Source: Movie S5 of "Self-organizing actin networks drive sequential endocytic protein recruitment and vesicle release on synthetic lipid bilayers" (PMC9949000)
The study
The authors coat microbeads with a synthetic lipid bilayer, attach purified yeast WASP (Las17, an activator of actin assembly) and add cytoplasmic extract of budding yeast, to test what endocytic proteins and actin do on a membrane outside the cell. No living cells are filmed.

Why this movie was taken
It follows one WASP-coated bead (about 5 µm) over time in extract from yeast expressing Bzz1-GFP and Sac6-RFP. Cyan is lipid (2% Atto647-DOPE in the bilayer); green is Bzz1, a WASP-binding endocytic protein; magenta is Sac6 (fimbrin), which marks actin filaments. Single panel: 3D rendering of part of a spinning-disk confocal stack. The white circle marks a spot the authors tracked and the white line its path. The clock (min:sec) counts from extract addition, about 80 to 100 min; one time point every 57 s, with repeated frames in the file. Scale bars 5 µm.

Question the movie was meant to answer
What happens to the bilayer lipid, Bzz1 and actin at the tracked spot over time, and how do their changes relate?

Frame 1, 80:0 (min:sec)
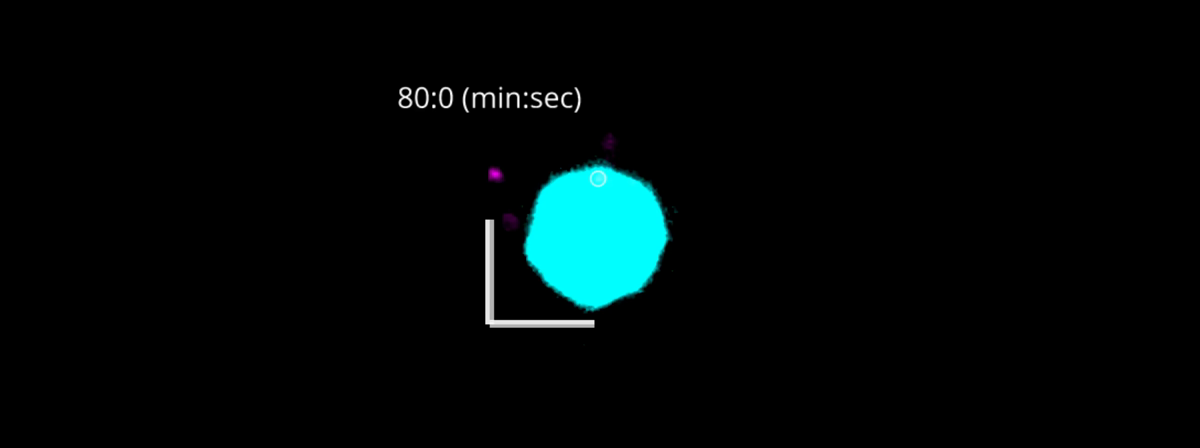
This is endocytic actin machinery rebuilt outside the cell: a lipid bilayer on a bead stands in for the plasma membrane, attached Las17 supplies the nucleation cue, and yeast extract supplies the rest. In living yeast, Las17 activates the Arp2/3 complex to grow branched actin, Sac6 crosslinks the filaments into a stiff network, and that network pulls the membrane inward against turgor within seconds. Bzz1 has a membrane-binding F-BAR domain and two SH3 domains (PMC10011730); Las17 carries proline-rich motifs that such domains bind, so Bzz1 can link the lipid to the actin regulators. The experiment asks whether these proteins assemble locally and reshape or remove lipid when there is no turgor, cell wall or cargo.

At 80 minutes the bilayer is present all over the bead, with lipid signal filling its outline. Sac6 has already begun to gather at the tracked site, near the bead's edge: the site is faintly but clearly paler than the surrounding lipid, and over saturated lipid only Sac6 can cause that. Sac6 also marks a few small patches beyond the bead, so actin structures already exist in the surrounding extract. They may have come off the bead earlier or formed in solution; one frame cannot tell. No distinct Bzz1 patch shows, but the saturated lipid would hide Bzz1 anywhere on the bilayer. On another bead from this study, filmed without the lipid channel, Bzz1 already coats the whole membrane at 80 minutes, so an unseen coat here is likely.

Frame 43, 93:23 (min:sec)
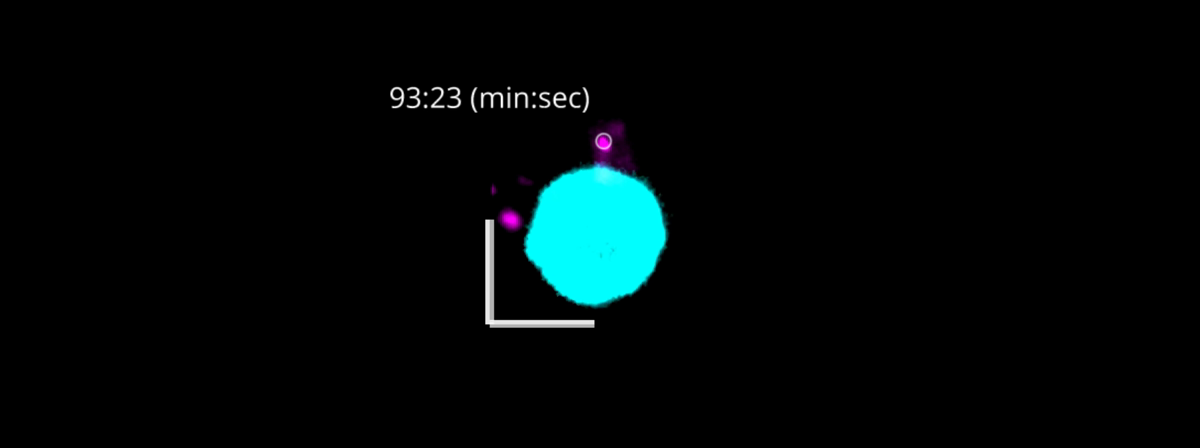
Actin assembly at the tracked site appears to carry a small piece of bilayer off the bead, and the lipid then disappears while the actin stays. Sac6 brightens at the site at each new time point from 80:00, so actin gathers before the lipid moves. By 83:50 to 84:47 lipid and Sac6 bulge together at the bead's edge. By 85:44 the spot has moved out, but a faint lipid bridge still joins it to the bilayer; by 87:39 there is a clear gap. The step just before 85:44 is the fastest, about 0.4 µm in a minute, still slower than in yeast, where a whole actin patch lives tens of seconds. Sac6 strengthens until about 88 minutes while lipid holds. Lipid then fades steadily from 88:37, is a speck on the outer side at 91:29, is barely visible at 92:26 and is gone by 93:23, when only Sac6 remains, over 1 µm from the bead.

With actin between lipid and bead, Las17-driven growth probably pushed the lipid outward. The lost bridge fits budding, but a tubule thinned below detection or torn bilayer remain possible, as do lipid dispersal or bleaching. The early pallor was Sac6, which alone can whiten saturated lipid. The released spot shows no Bzz1 signal beyond what lipid and Sac6 explain, although weak Bzz1 could escape detection.

The pallor on the bead vanishes as the spot leaves and returns from 89:34, so Sac6 is building up again beneath it. The faint Sac6 network around the spot also spreads, and a neighbouring off-bead patch gains Sac6 mainly between 84:47 and 87:39.

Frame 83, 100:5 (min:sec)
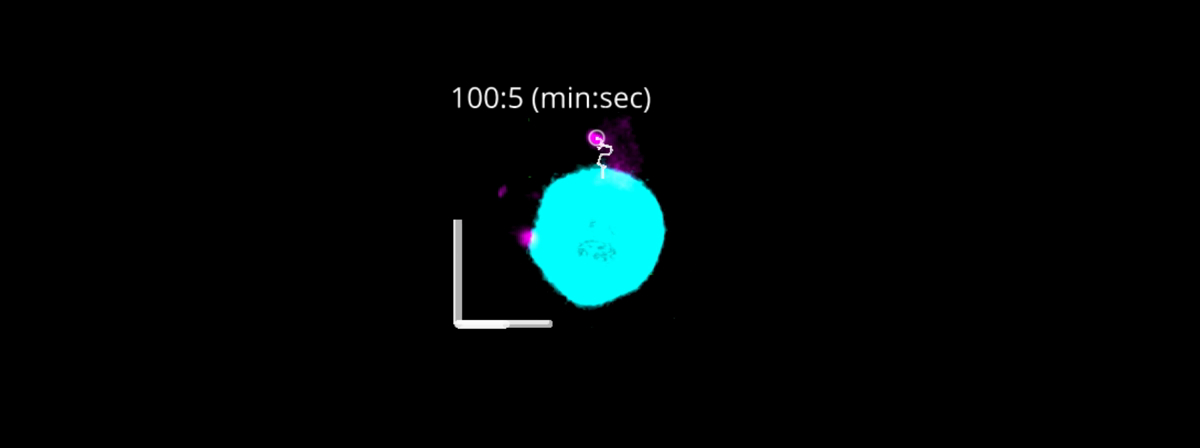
The released actin structure outlasts its lipid: Sac6 still marks a compact tracked spot at 100:05, with no lipid returning and no distinct Bzz1 patch. Its outward run has slowed to a creep. Between 93:23 and 100:05 it shifts only about 0.4 µm in this view, roughly 0.3 µm farther from the bilayer and 0.3 µm along it. Pushing has probably weakened, or the spot is held by the fainter Sac6 network that still reaches the membrane. The pale base of that network roughly doubles in Sac6 signal over the interval, so actin is still accumulating there, consistent with continued Las17-driven assembly.

The neighbouring Sac6 patch nearly doubles in signal and elongates through 99:08. At 100:05, before the view turns, it is rounder, has about half the signal and lies about 0.8 µm farther along the bead's flank. It may have lost actin or drifted partly out of the imaged stack. Its later approach to the bilayer is not movement, because the rendering then rotates while the clock stays at 100:05.

The movie supports lipid and actin leaving together, lipid fading first and Sac6 persisting. It does not resolve when Bzz1 acts or whether the lipid underwent scission. Dim flecks spread in the middle of the bilayer during this interval, so lipid signal is falling there too, which keeps bleaching possible.

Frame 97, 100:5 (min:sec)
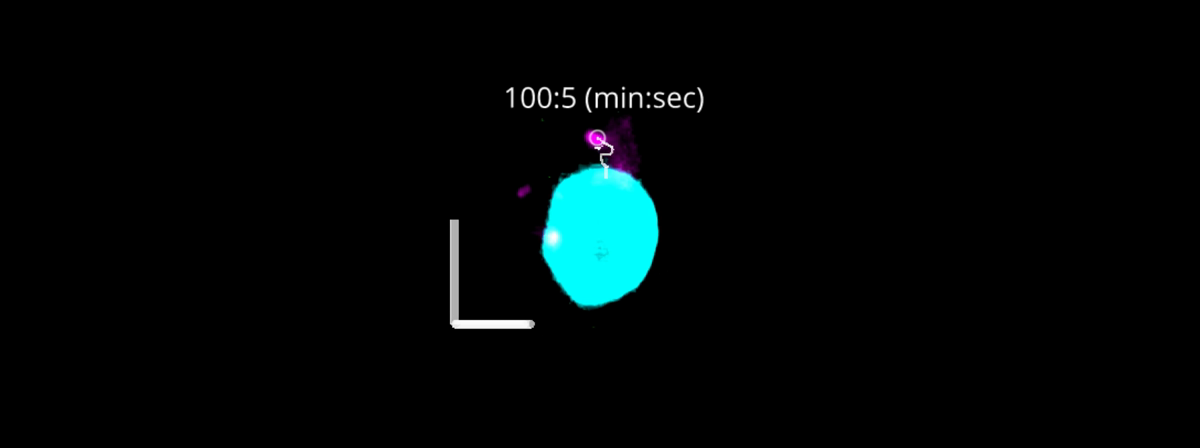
No biological time passes here: the clock stays at 100:05 while the rendering turns, so actin and lipid are seen from another angle rather than changing. The tracked Sac6 structure still stands clear of the bilayer as the view turns, so its separation is a real distance and not an effect of one viewing angle. It carries no visible lipid or separate Bzz1 signal. The fainter Sac6 network still runs from the bilayer to beside the spot, which leaves tethering possible, but the turn shows no clear link between them.

The Sac6 patch at the bead's flank now projects over the lipid and looks white. Sac6 over saturated lipid gives this alone, so it is not evidence that Bzz1 has arrived. The patch had already shrunk on reaching 100:05, before the turn began, so viewing angle does not explain that change; actin loss or drift out of the partial stack could. The bead's narrower outline probably reflects the partial stack, not a deforming membrane.

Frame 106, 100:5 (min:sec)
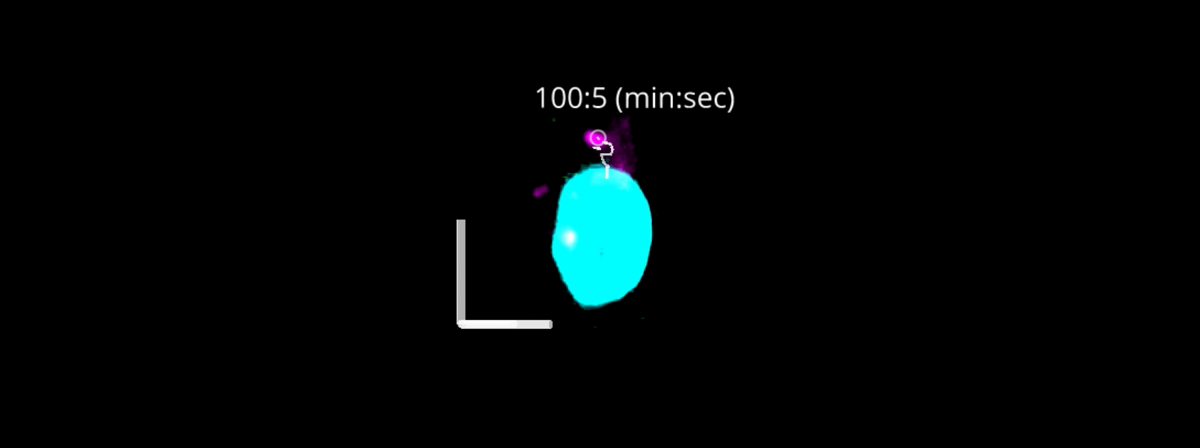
Neither actin nor membrane changes here: the clock still reads 100:05 and the rendering keeps turning, so these views add only geometry to the last time point. The tracked Sac6 structure remains clear of the bilayer, with no visible lipid or distinct Bzz1. The faint Sac6 network still lies beside it and reaches the membrane, but its narrower outline comes from the turn, not from filament loss.

The Sac6 patch at the flank shifts inward over the lipid as the bead turns, and its faint outward tail nearly disappears. It probably stands on or just outside the bilayer, with its tail now overlapping the bead, so the loss is not disassembly. A smaller Sac6 patch stays off the membrane in every view, supporting real separation. The tiny Bzz1-channel specks near the bead's edge match no Sac6 structure and may be noise, so when Bzz1 acts remains unresolved.

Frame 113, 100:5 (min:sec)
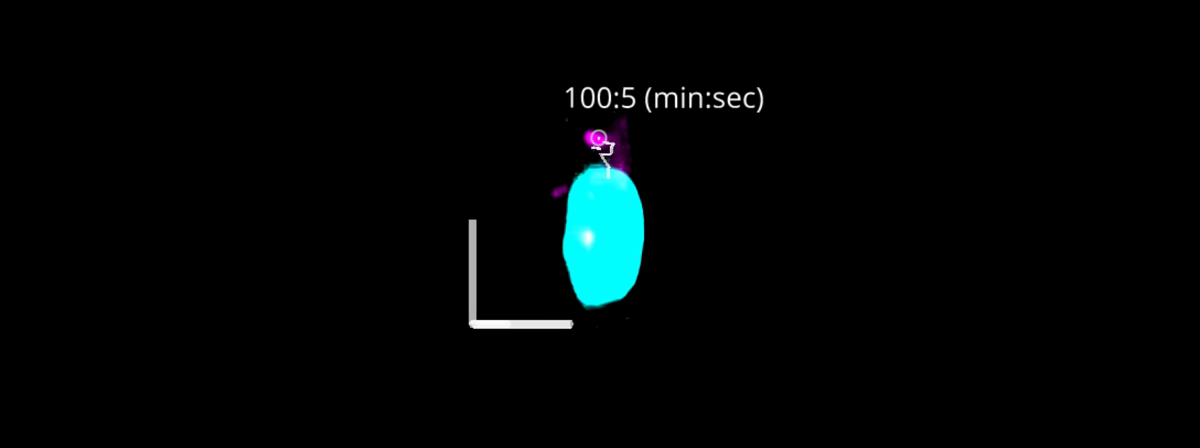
The actin and the bilayer have not visibly changed, because the clock stays at 100:05 and only the viewing angle moves. The tracked Sac6 structure keeps its gap from the membrane through the turn and shows no lipid or distinct Bzz1, so the end state stands: actin that has left the bead and outlasted the lipid it appeared to carry.

The smaller Sac6 patch now projects almost against the bilayer's edge, but this is not actin docking on the membrane. A clear gap in any one view proves separation, whereas apparent contact in another does not prove attachment. The flank Sac6 patch slides farther over the lipid for the same reason, and its whiteness still cannot reveal Bzz1.

The faint Sac6 network looks narrower but still reaches the bilayer beside the tracked spot. No bridge between them is resolved, so tethering remains a guess, and the turn cannot show whether assembly at the membrane continues.

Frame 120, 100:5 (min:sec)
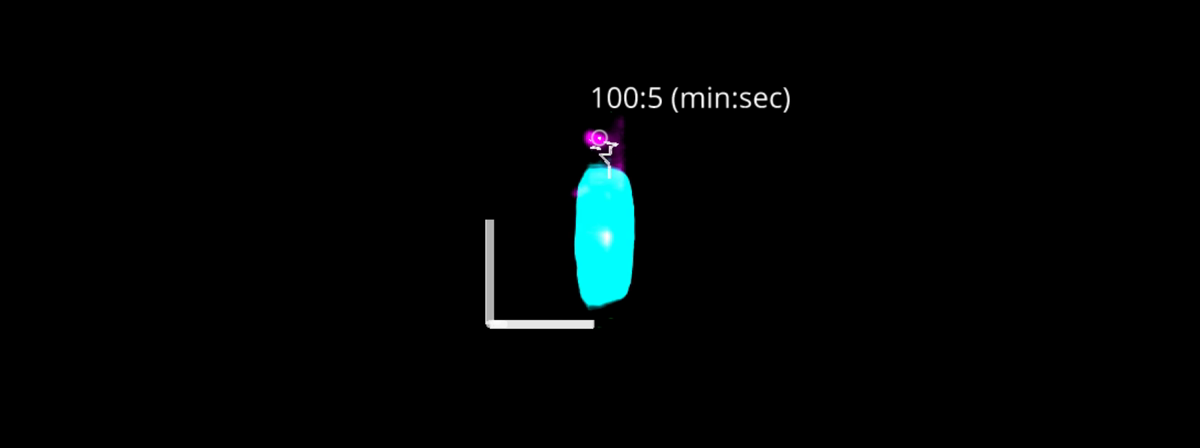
The reconstituted actin and bilayer did not visibly change, because the clock stays at 100:05 while the view turns. The tracked Sac6 structure still stands clear of the membrane, with no visible lipid or distinct Bzz1.

The turn does provide a useful check on the Bzz1 question. The smaller Sac6 patch, seen apart from the bilayer in earlier views, now projects partly over it, and only the overlapping part turns pale while the rest still shows Sac6 alone. Sac6 without detectable Bzz1 is therefore enough to whiten the lipid, which strengthens the reading of the pale sites as actin, though it does not exclude Bzz1 there.

It also limits an earlier inference. Sac6 beneath the tracked spot did increase with time up to 100:05, but off-bead actin lying in front of or behind the lipid could look the same as actin on the membrane. Continued Las17-driven assembly on the bilayer remains plausible but unproven.

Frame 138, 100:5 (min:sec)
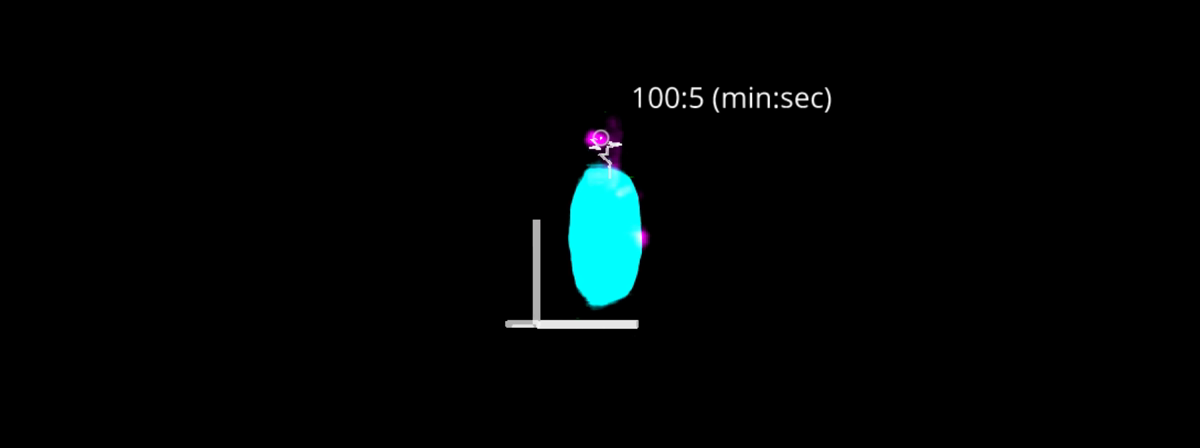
The reconstituted actin and bilayer did not visibly change, because the clock stays at 100:05 while the view keeps turning. The tracked Sac6 structure again stays clear of the membrane, with no visible lipid or distinct Bzz1.

The turn gives a second side view of the flank Sac6 patch. It crosses the lipid as a white spot and emerges at the opposite edge, where the part beyond the bilayer shows Sac6 alone. Its whiteness therefore comes largely from overlap, although weak Bzz1 over the lipid stays hidden. No gap is resolved here, consistent with actin at or close to the Las17-coated surface, but apparent contact still cannot prove attachment.

The smaller Sac6 patch loses its protruding part against the lipid, leaving a pale streak, again without implying disassembly. The bilayer's outline narrows and then widens again, supporting a partial stack viewed edge-on rather than membrane deformation.

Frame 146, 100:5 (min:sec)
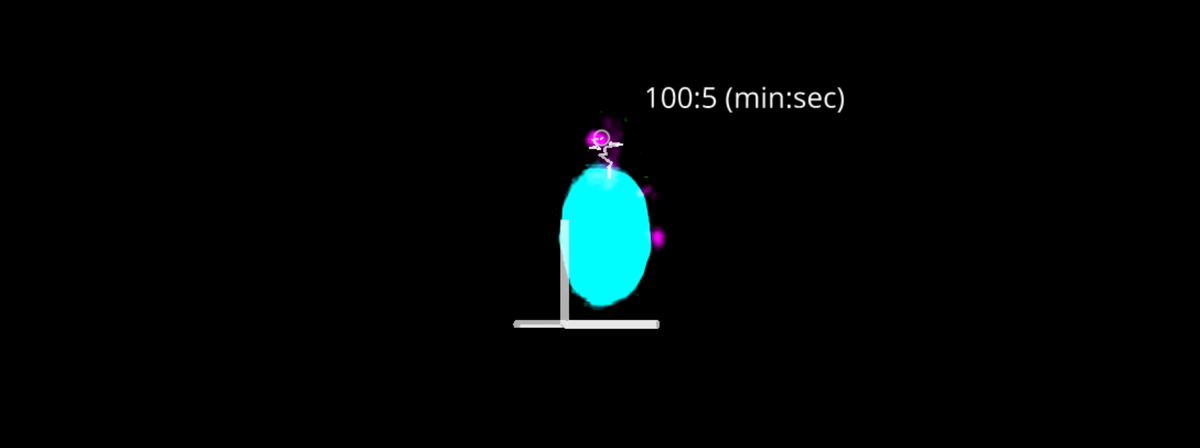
The actin and bilayer have not visibly changed, because the clock stays at 100:05 and only the view turns. The tracked Sac6 structure keeps its gap from the membrane, still without visible lipid or distinct Bzz1.

The turn brings both other Sac6 patches out past the bilayer's edge. The flank patch loses its white overlap and shows Sac6 alone, centred roughly 0.3 µm beyond the lipid with at most a hairline gap. It probably sits just outside the Las17-coated surface, too close to tell attachment from near contact. The pale streak also emerges largely as Sac6, with a fainter piece beyond it. Those pale areas therefore needed no Bzz1, and the streak's earlier disappearance was not disassembly. The Bzz1-channel specks coincide with neither patch.

The pallor beneath the tracked spot persists, but the faint network overlies the same region, so assembly on the membrane remains unproven.

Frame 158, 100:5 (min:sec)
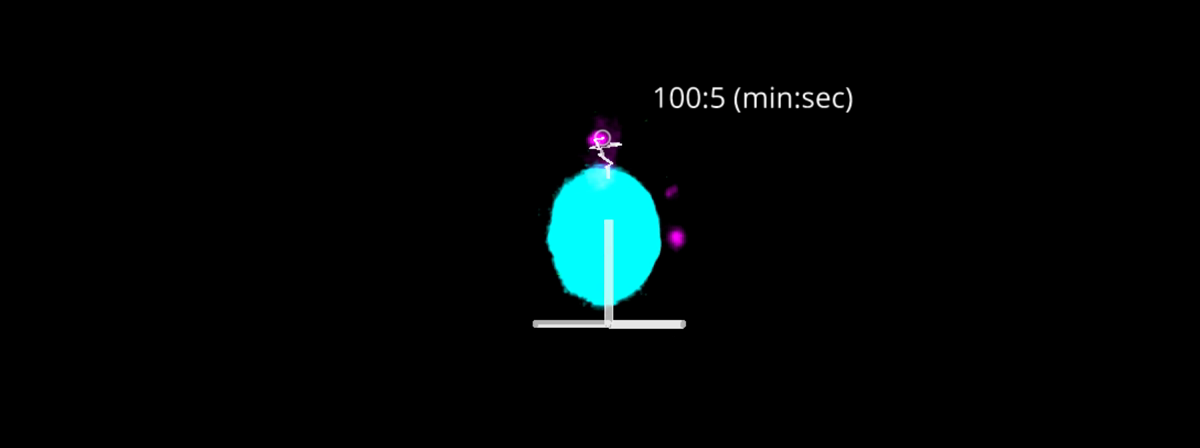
The actin and bilayer have not visibly changed, because the clock stays at 100:05 and the view is still turning. The turn does settle where the flank Sac6 patch lies. It now stands clear of the lipid on all visible sides, its centre roughly 0.7 µm beyond the edge with a dark gap between, so I was wrong to place it at or just outside the Las17-coated surface. The smaller Sac6 patch is also fully separated, and its pale overlap is gone.

All three compact Sac6 structures are therefore off the visible bilayer and carry no detectable lipid or Bzz1. Such actin could have detached from the bead or assembled in the extract. Only the tracked one was seen leaving with lipid, so the other two cannot count as further release events.

The pallor beneath the tracked spot persists where the faint Sac6 network meets the membrane. It lies near the rotation axis, so this turn tests it poorly, and continued assembly there remains a guess.

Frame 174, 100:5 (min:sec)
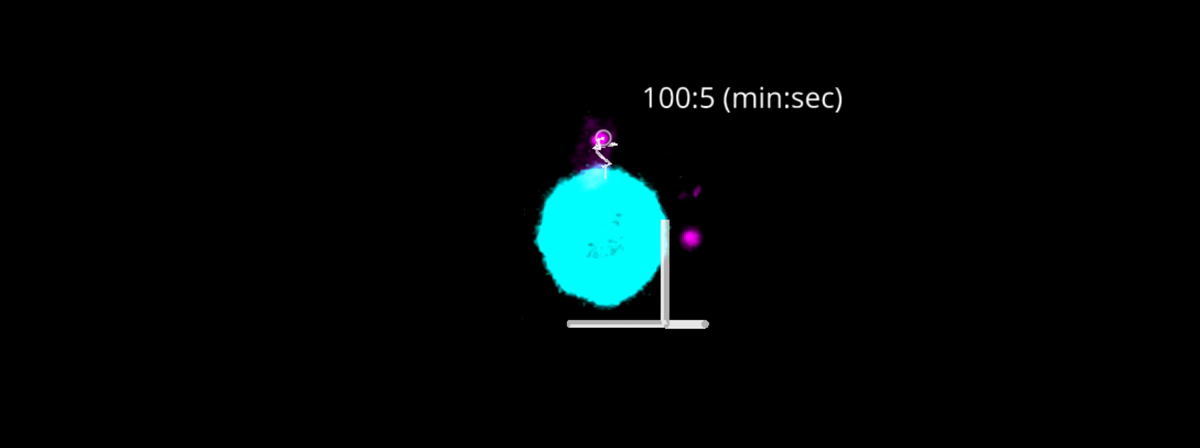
The actin and bilayer have not visibly changed, because the clock stays at 100:05 while the view turns toward the bead's face. The flank Sac6 patch now projects about 1.1 µm beyond the lipid edge, confirming that this actin is detached from the visible bilayer. The smaller Sac6 patch resolves into two pieces, which were previously overlapping and have not newly fragmented.

Dim flecks emerge in the middle of the lipid as the bead turns, but they are not holes opening now. The bilayer is a shell seen through its thinnest part here, so patchy or weak labelling shows more easily. They probably match the small lipid losses seen earlier. No Sac6 or Bzz1 marks them, so nothing links them to actin-driven removal.

The faint Sac6 network spreads sideways in this view and still meets the membrane at the pale region. Their continued alignment fits a real actin base there, though overlap remains possible.

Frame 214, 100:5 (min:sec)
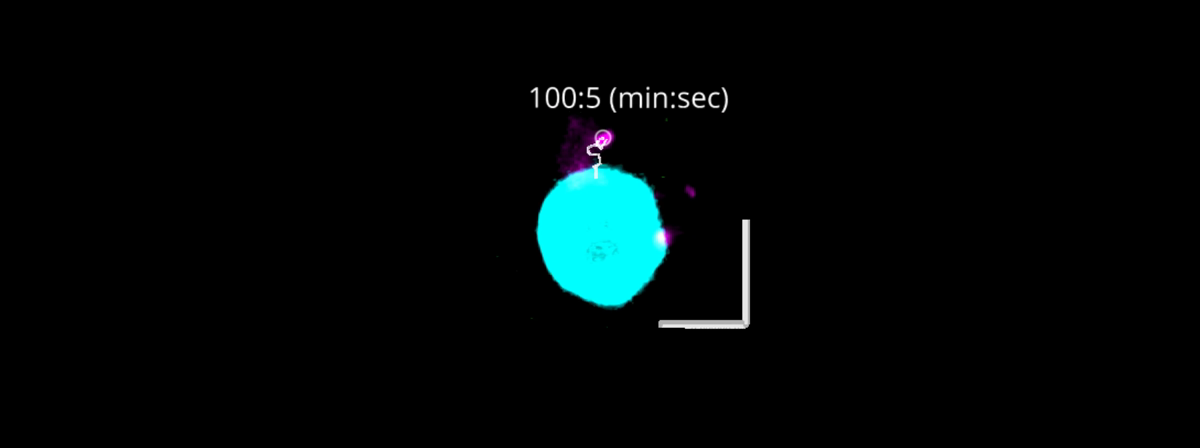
The actin and bilayer have not visibly changed, because the clock stays at 100:05 while the view turns. The turn shows that the tracked Sac6 structure lies at one side of the faint Sac6 network, not in its middle: the network and its pale base swing aside together while the structure stays clear of the lipid. Their shared shift favours a network base on or near the Las17-coated membrane and makes chance overlap with the tracked structure less likely. It does not show that assembly continues, and with no clear bridge, tethering remains a guess.

The flank Sac6 patch, separated by a clear gap a moment ago, now overlaps the lipid edge and whitens only there, so it has neither docked nor recruited detectable Bzz1. The bilayer flecks also shrink with angle, which argues against holes opening or resealing.

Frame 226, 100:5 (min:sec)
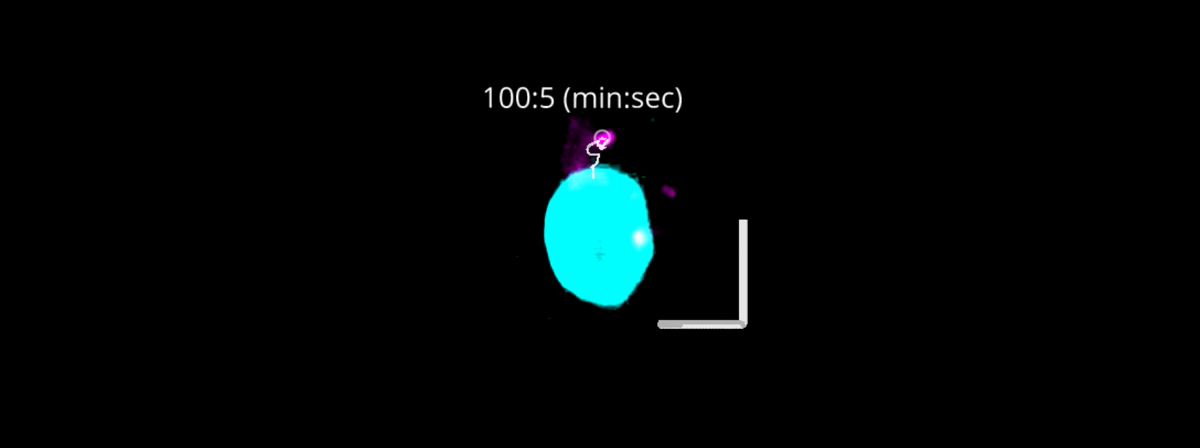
The actin and bilayer have not visibly changed, because the clock stays at 100:05 while the view turns. The flank Sac6 patch, already shown to be detached, now lies wholly within the lipid outline and looks like a bright white membrane spot, with its faint outward tail almost hidden. A dim Sac6 fragment near it makes the same passage and leaves only a slight pallor.

This sets a limit on any single view: pallor within the bilayer reports Sac6 somewhere along the line of sight, not necessarily on the Las17-coated surface, and it never reports Bzz1. The early pallor at the tracked site has better support, because it brightened at each time point and then emerged at the bead's edge together with lipid. That continuity favours actin assembling on or very near the bilayer there.

The tracked Sac6 structure still stands clear, without visible lipid or Bzz1. The faint network narrows with the turn but keeps its pale base, still consistent with a membrane-associated base.

